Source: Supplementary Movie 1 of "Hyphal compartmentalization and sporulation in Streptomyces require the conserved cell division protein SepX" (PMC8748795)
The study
Streptomyces venezuelae is a filamentous bacterium that makes two kinds of division septa: cross-walls in growing vegetative hyphae, and closely spaced septa that turn hyphae into spores. Both depend on FtsZ, which assembles into Z-rings. The authors study SepX, a predicted membrane protein with no similarity to proteins of known function, using tagged strains, mutants and time-lapse imaging.

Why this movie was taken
To see where SepX is in otherwise wild-type cells. Strain MB256 carries extra tagged copies of both genes, each under its own promoter. Left panel, yellow: FtsZ-YPet. Right panel, grey: SepX-mCherry, whose signal is described as weak. Hyphae grew from spores in a microfluidic plate, first in fresh medium, then in spent medium that promotes sporulation; filming began about 8 h after germination. The clock runs from 0 to 820 min, apparently 20 min per frame, although the methods give 40 min intervals for SepX-mCherry. Scale bar 10 µm.

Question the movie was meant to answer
Where are FtsZ and SepX in the hyphae, and how do their distributions compare over time?

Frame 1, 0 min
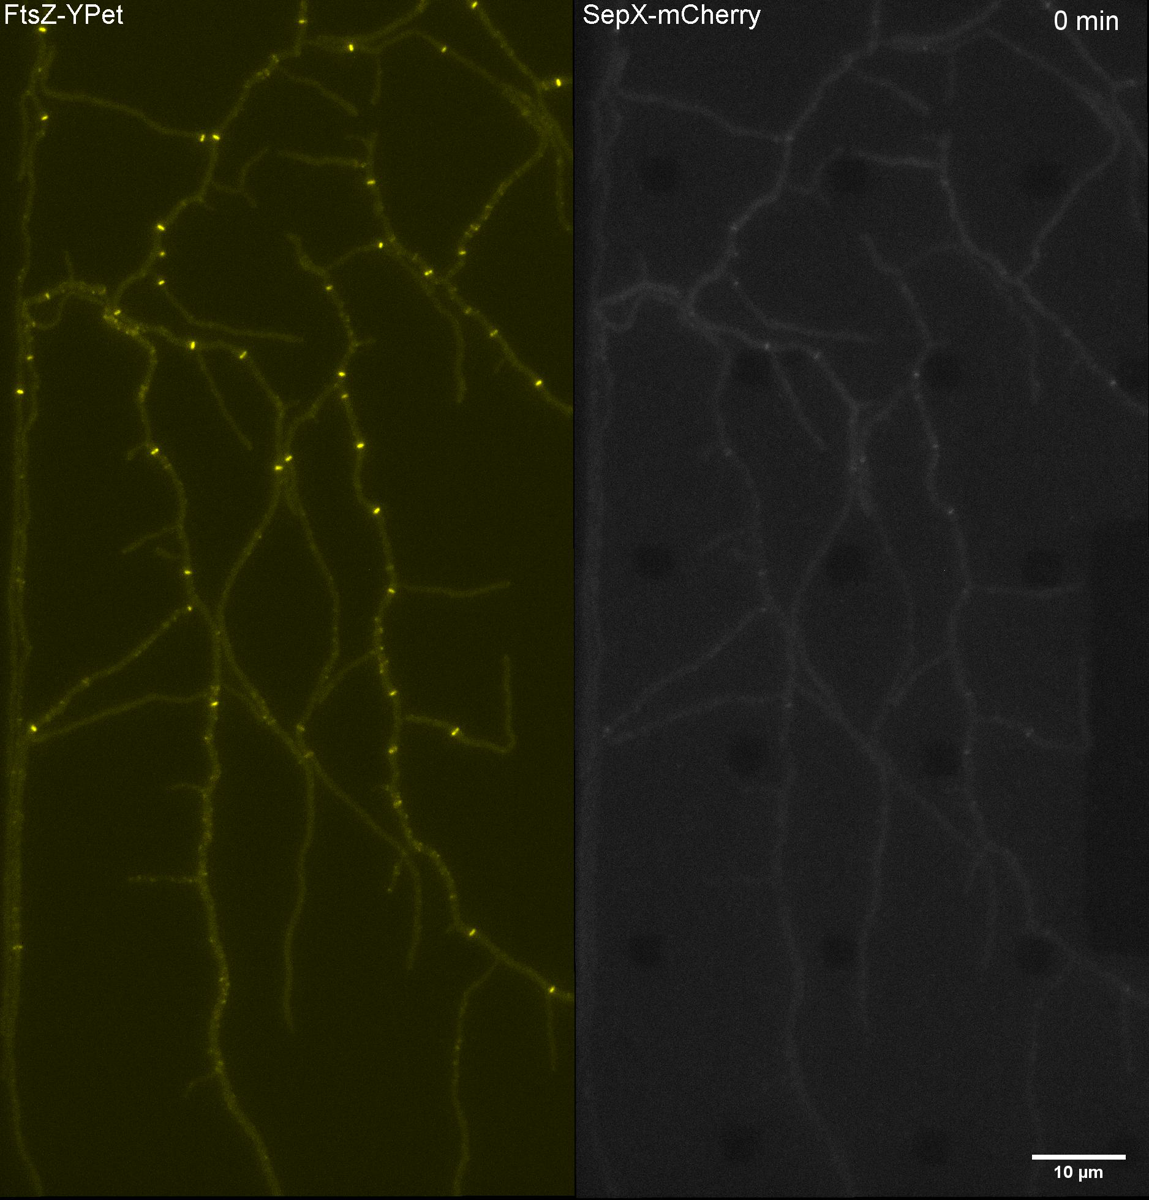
Streptomyces venezuelae grows as branching, multigenomic hyphae that extend at their tips and seldom divide. In vegetative growth, FtsZ polymerises into isolated Z-rings that direct cross-walls; these split the hypha into long compartments that usually stay attached. In sporulation, FtsZ instead builds ladders of regularly spaced rings, and nearly synchronous septation turns a hypha into a chain of spores. SepX is a predicted membrane protein of unknown function. With both proteins tagged in one strain, the movie can test whether SepX sits at division sites, and whether it does so at cross-walls, sporulation septa or both.

The mycelium is now in its vegetative state. FtsZ-YPet forms bright spots and short bars across the hyphae at irregular intervals, probably Z-rings at cross-wall sites, with many fainter specks between them that may be short filaments or assembling rings. The thin side branches and outermost tips have few bright structures, and no ladder is present.

SepX-mCherry is faint along the hyphae, with sparse foci. Several coincide with bright FtsZ structures, including one on a short side branch, so SepX is already at some likely cross-wall sites. Many FtsZ specks lack a visible SepX partner, but the weak signal could hide one, and autofluorescence may contribute to the diffuse component.

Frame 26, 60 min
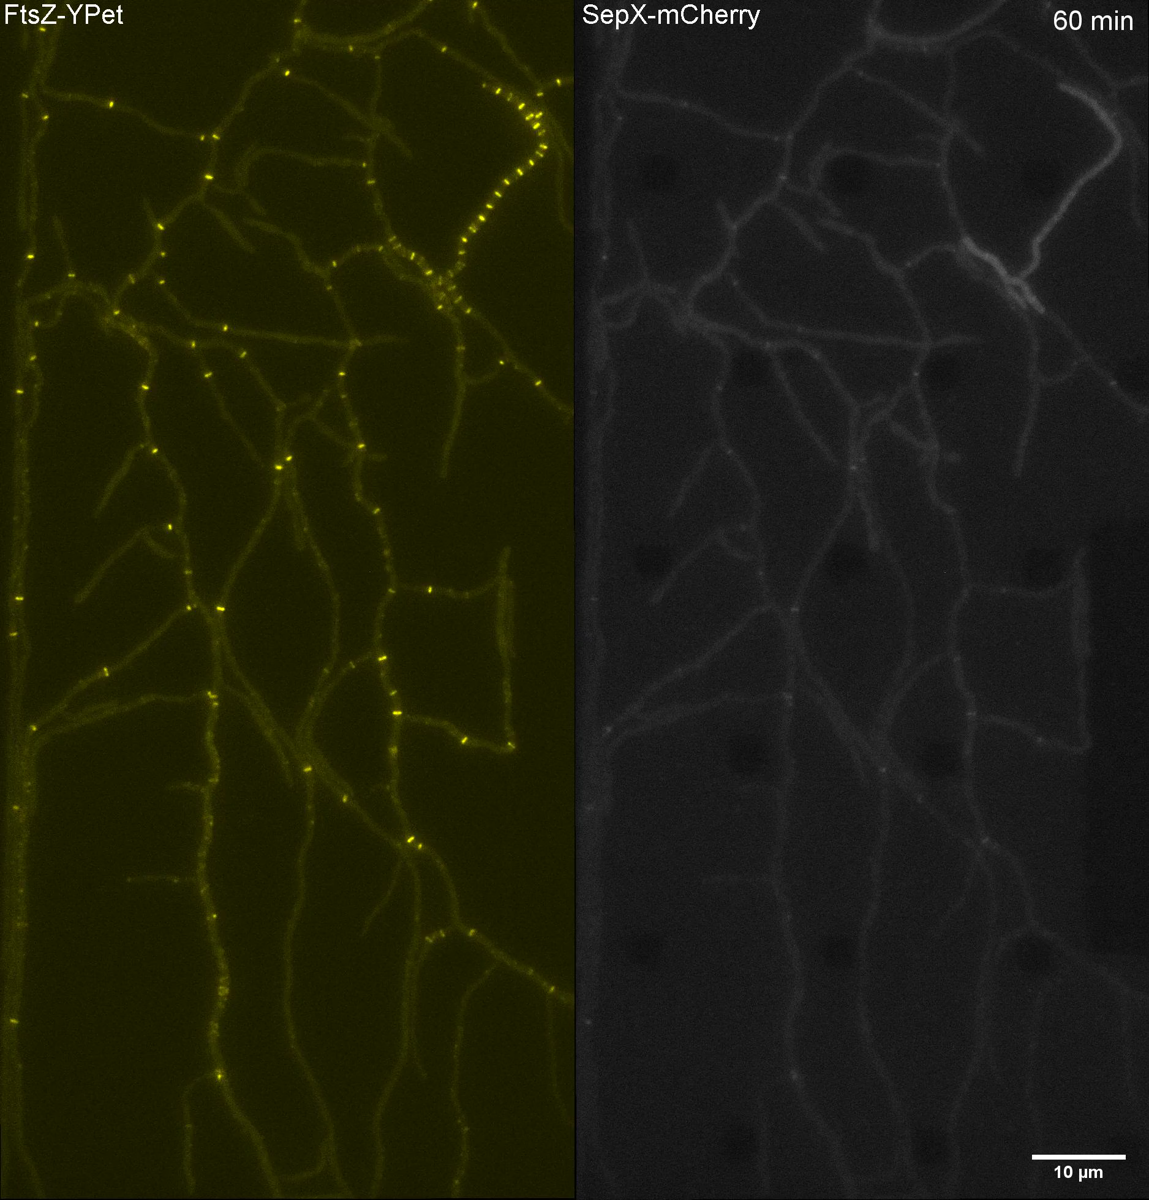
Several hyphal segments have entered sporulation while the surrounding mycelium keeps growing vegetatively. In the segments near one branched junction, FtsZ goes from scattered specks to many weak, closely spaced bars within 20 min. By 40 to 60 min these become a bright ladder of Z-rings about 1.3 µm apart, so many division sites mature together. The total FtsZ signal roughly doubles along the long segment, consistent with the developmental induction of ftsZ by WhiA and WhiB known in S. venezuelae (PMC4850268).

SepX-mCherry brightens clearly in the same segments, mostly after the first weak bars appear. Most of this signal fills the segments evenly, so SepX probably accumulates along the membrane, but by 60 min faint crossbands on top of it begin to match the Z-rings, the first sign that SepX also gathers at sporulation division sites. Bleed-through from FtsZ-YPet is unlikely to make them, because bright isolated Z-rings elsewhere often have no SepX counterpart. Both changes stop abruptly along the hypha, probably because cross-walls confine the developmental switch to particular compartments.

Elsewhere, side branches extend, isolated Z-rings appear on some of them, and SepX remains faint with sparse foci.

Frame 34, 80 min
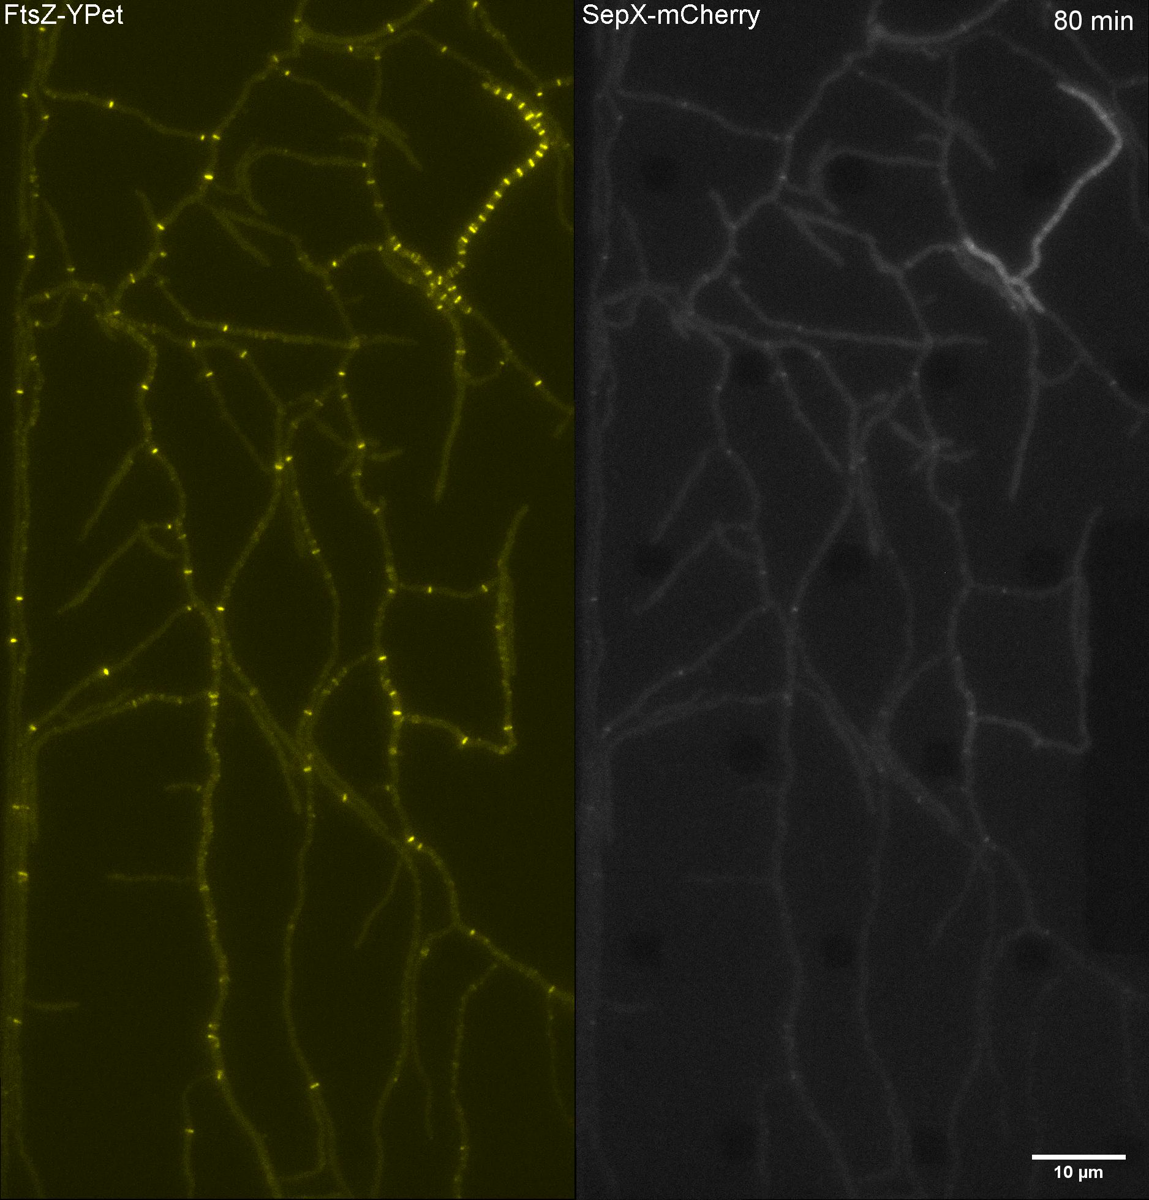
The sporulating segments are now consolidating the division sites they have already chosen. In the long ladder, the FtsZ rungs stay largely in place and brighten, while weaker Z-rings around the branched junction sharpen into bright bars, so filaments are probably condensing into mature rings. The ladder's outer end does not advance. SepX-mCherry keeps rising in the same segments, its increase over the starting level nearly doubling in 20 min, so synthesis is still under way. It remains mostly continuous, but weak crossbands now coincide with many of the sharpened Z-rings. SepX therefore probably gathers at sporulation division sites as rings mature, on top of a larger pool spread along the membrane.

The surrounding vegetative hyphae keep growing, with several side-branch tips advancing about 2–5 µm in 20 min. Many isolated Z-rings persist at their earlier sites, and new ones appear, including one on a short connecting branch. Faint bars also multiply along a nearly straight interior hypha and one below it. These could be the start of another ladder or transient assemblies, but SepX has not risen there.

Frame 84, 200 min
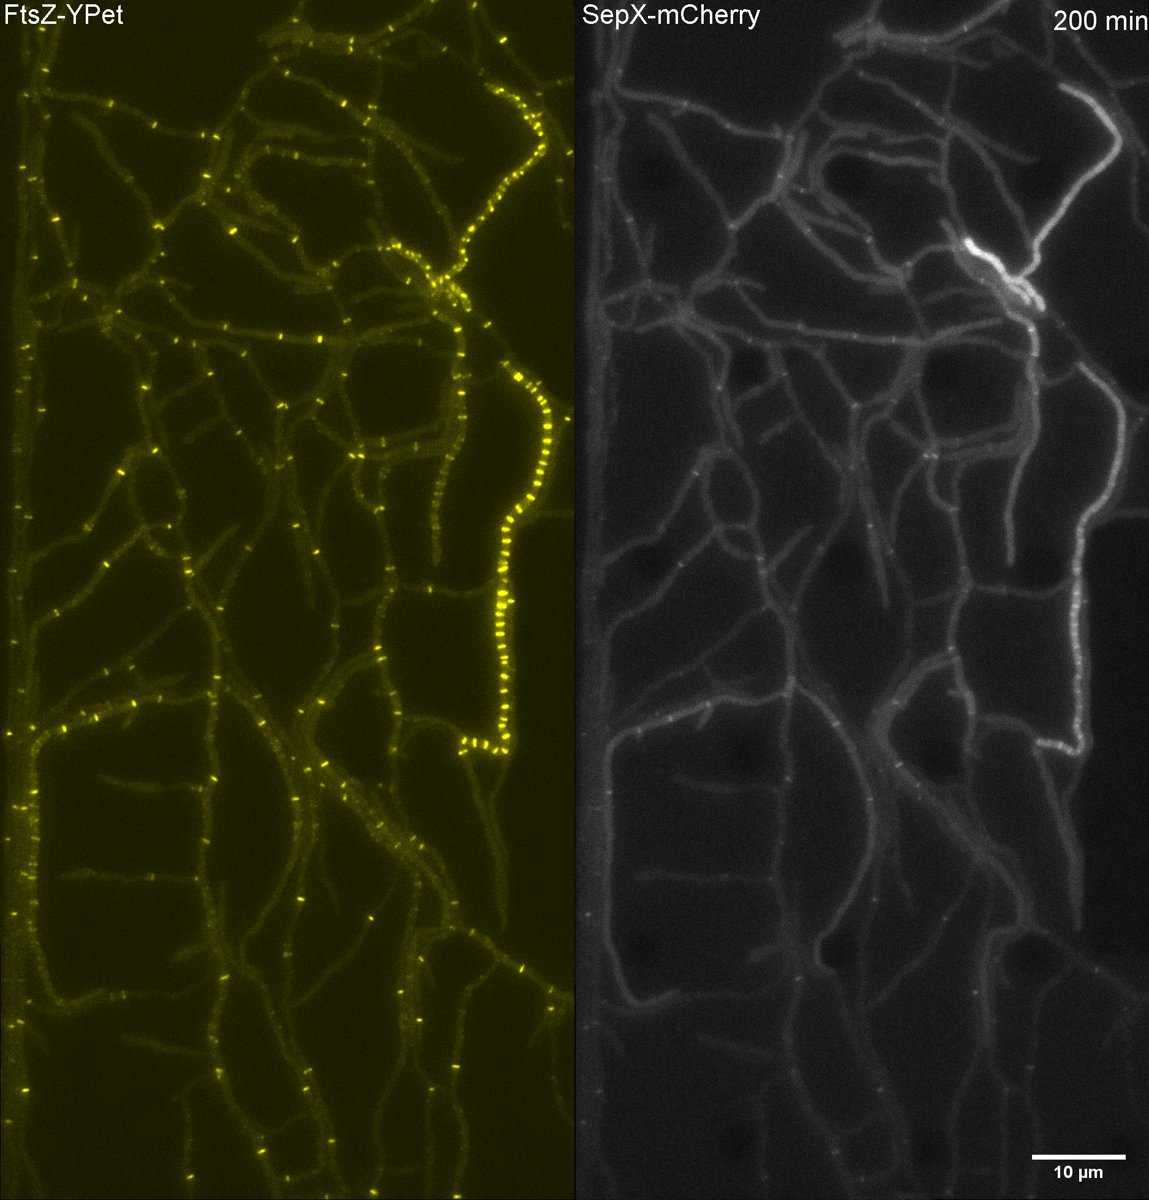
A second hypha, beside the gap in the mycelium, has switched from tip growth to sporulation. Its tip advances roughly 15 µm, mostly by about 140 min, then nearly stops as weak FtsZ bars, already present in the older part of the hypha, sharpen into a bright, regular ladder. SepX-mCherry rises after the first bars, reaching half its increase some 50 min after the rungs do. By 180–200 min it is beaded along this ladder with bands that fall on the Z-rings, as in the first ladder at the same stage. The ladder ends where isolated Z-rings stood at 80 min, supporting confinement by cross-walls.

In the first sporulating segments, the FtsZ rungs break from full-width bars into smaller, often off-axis spots after about 140 min. Total FtsZ there has not fallen, so the rings are probably constricting or fragmenting as septa form, though closure is not visible. SepX brightens further there to a plateau, but its bands no longer match FtsZ. Since the FtsZ spots are still bright, this loss also argues against bleed-through. The branch below the junction is gaining FtsZ bars and SepX.

Elsewhere, vegetative branching continues, and SepX foci mark many isolated Z-rings. The interior hyphae I flagged earlier formed no ladder.

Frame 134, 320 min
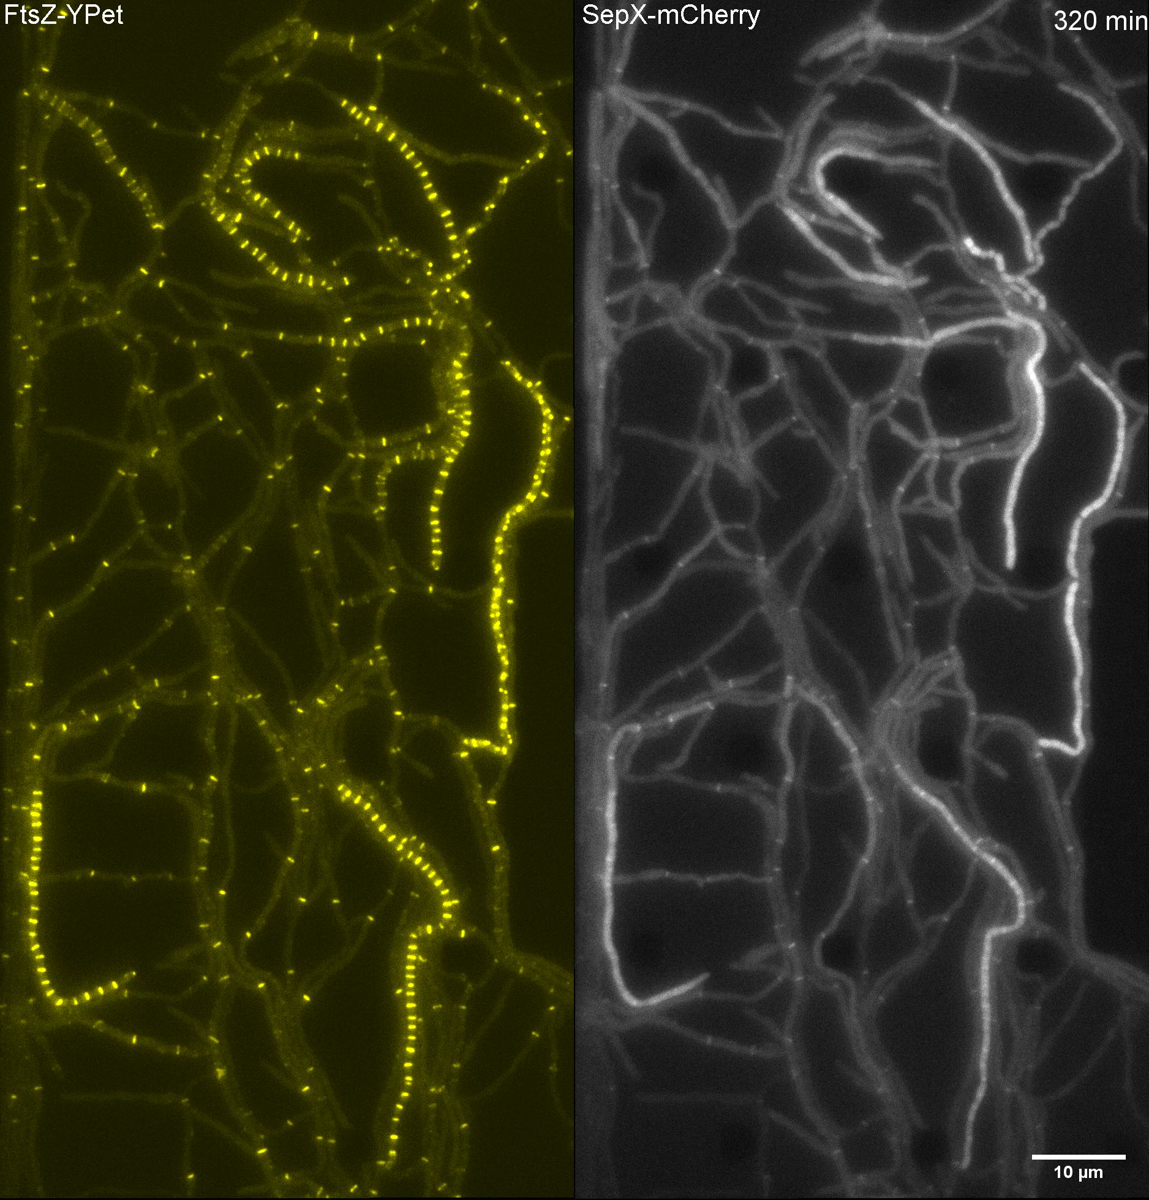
Sporulation has spread to many separate compartments, each on its own schedule, so the switch is probably set locally rather than by the medium alone. Ladders of Z-rings now occupy the curled hyphae, the branch below the junction, a long diagonal interior hypha with its trailing branch, and a hypha at the mycelium's far edge whose tip has nearly stopped. In most, weak FtsZ bars appear by about 220–260 min and sharpen together, and SepX-mCherry reaches half its rise about 25–45 min after the rungs do, repeating the earlier order. As the rungs sharpen, between about 260 and 320 min, SepX again forms crossbands on them in the far-edge, interior and upper hyphae, so enrichment at young sporulation rings is a recurring step.

The first sporulating segments show the next stage: SepX declines gradually from about 220 min, losing about a third of its rise in the long segment, while newer segments brighten, so bleaching alone cannot explain it. Their outlines become wavy and kinked as FtsZ thins to uneven spots, which fits septa closing and spores rounding. SepX accumulation is therefore probably transient, through degradation or halted synthesis.

The gap-side ladder is losing regularity while SepX stays high. Isolated vegetative Z-rings persist elsewhere, many with SepX foci.

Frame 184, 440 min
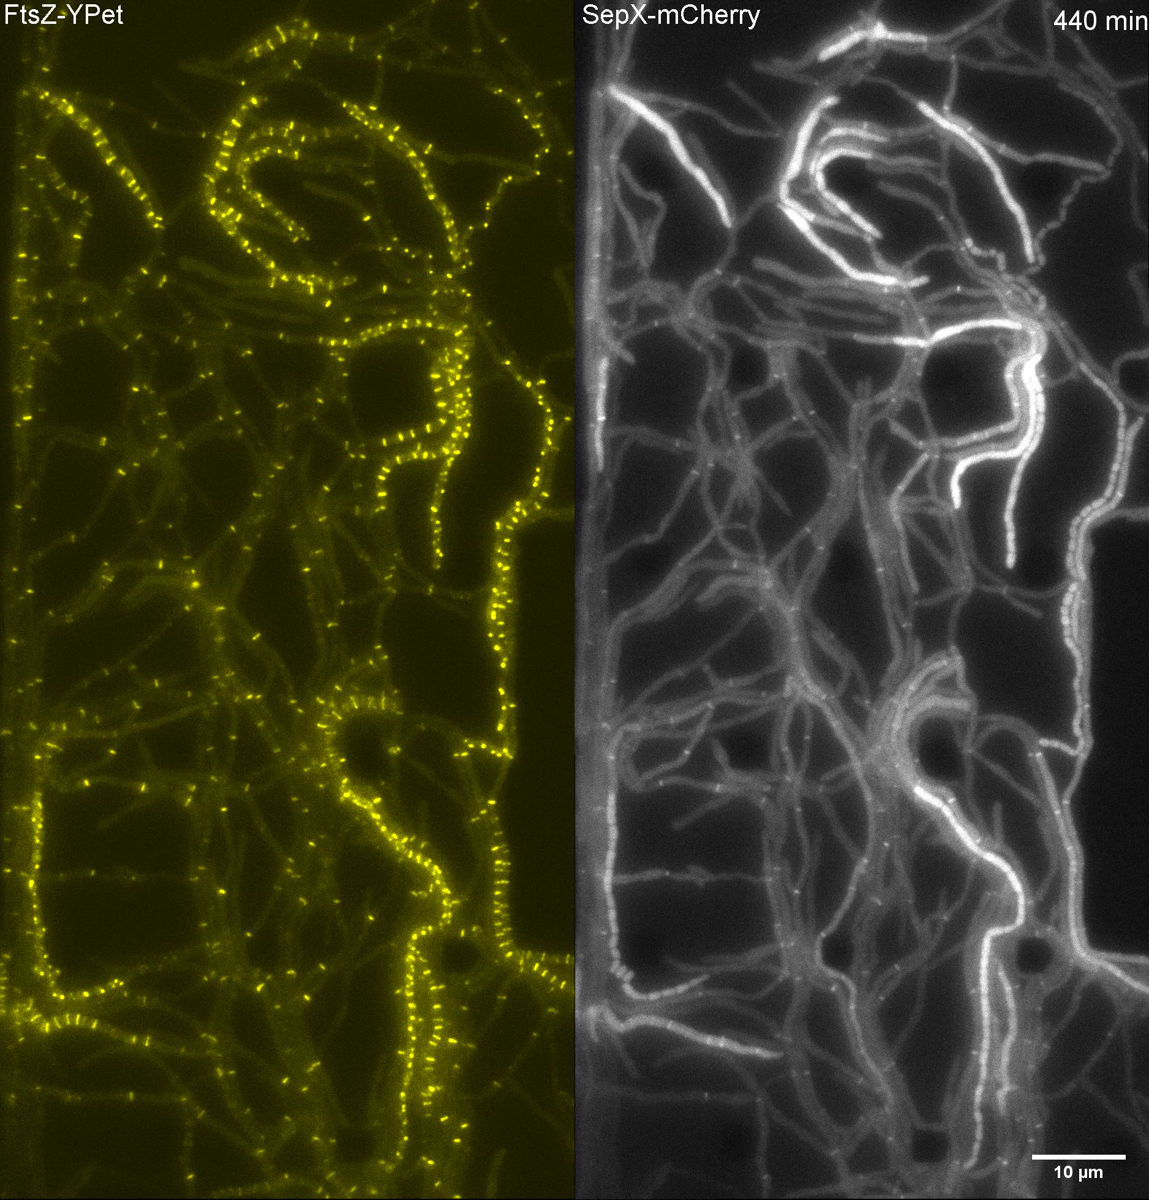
The older ladders are being converted into chains of probable prespores while neighbouring compartments begin the programme. In the gap-side hypha, SepX-mCherry drops mainly after about 360 min, and the smooth stripe breaks into short units separated by dark gaps. The far-edge hypha does the same and goes further: at about 420–440 min several units at its bend tilt out of line, so septa there have very probably closed and neighbours are losing attachment. Beading at this stage reflects prespore outlines, with gaps rather than bands at the division sites. FtsZ there dims to uneven spots, although a neighbouring hypha alongside may contribute some bars.

New ladders form in the hyphae below the far-edge segment, along the gap's lower margin and around the central bend. In the upper diagonal hypha, SepX reaches half its rise about 30 min after the rungs. In the ladder along the gap's lower margin, SepX bands coincide with the young rungs. In the lower branch, the brightest SepX crossbands sit on isolated Z-rings that stood there before SepX rose, so they are probably cross-walls; SepX also fills this outer stretch although no ladder has formed in it.

The long interior ladder still holds high SepX, while its FtsZ rungs lose regularity. Isolated vegetative Z-rings persist elsewhere.

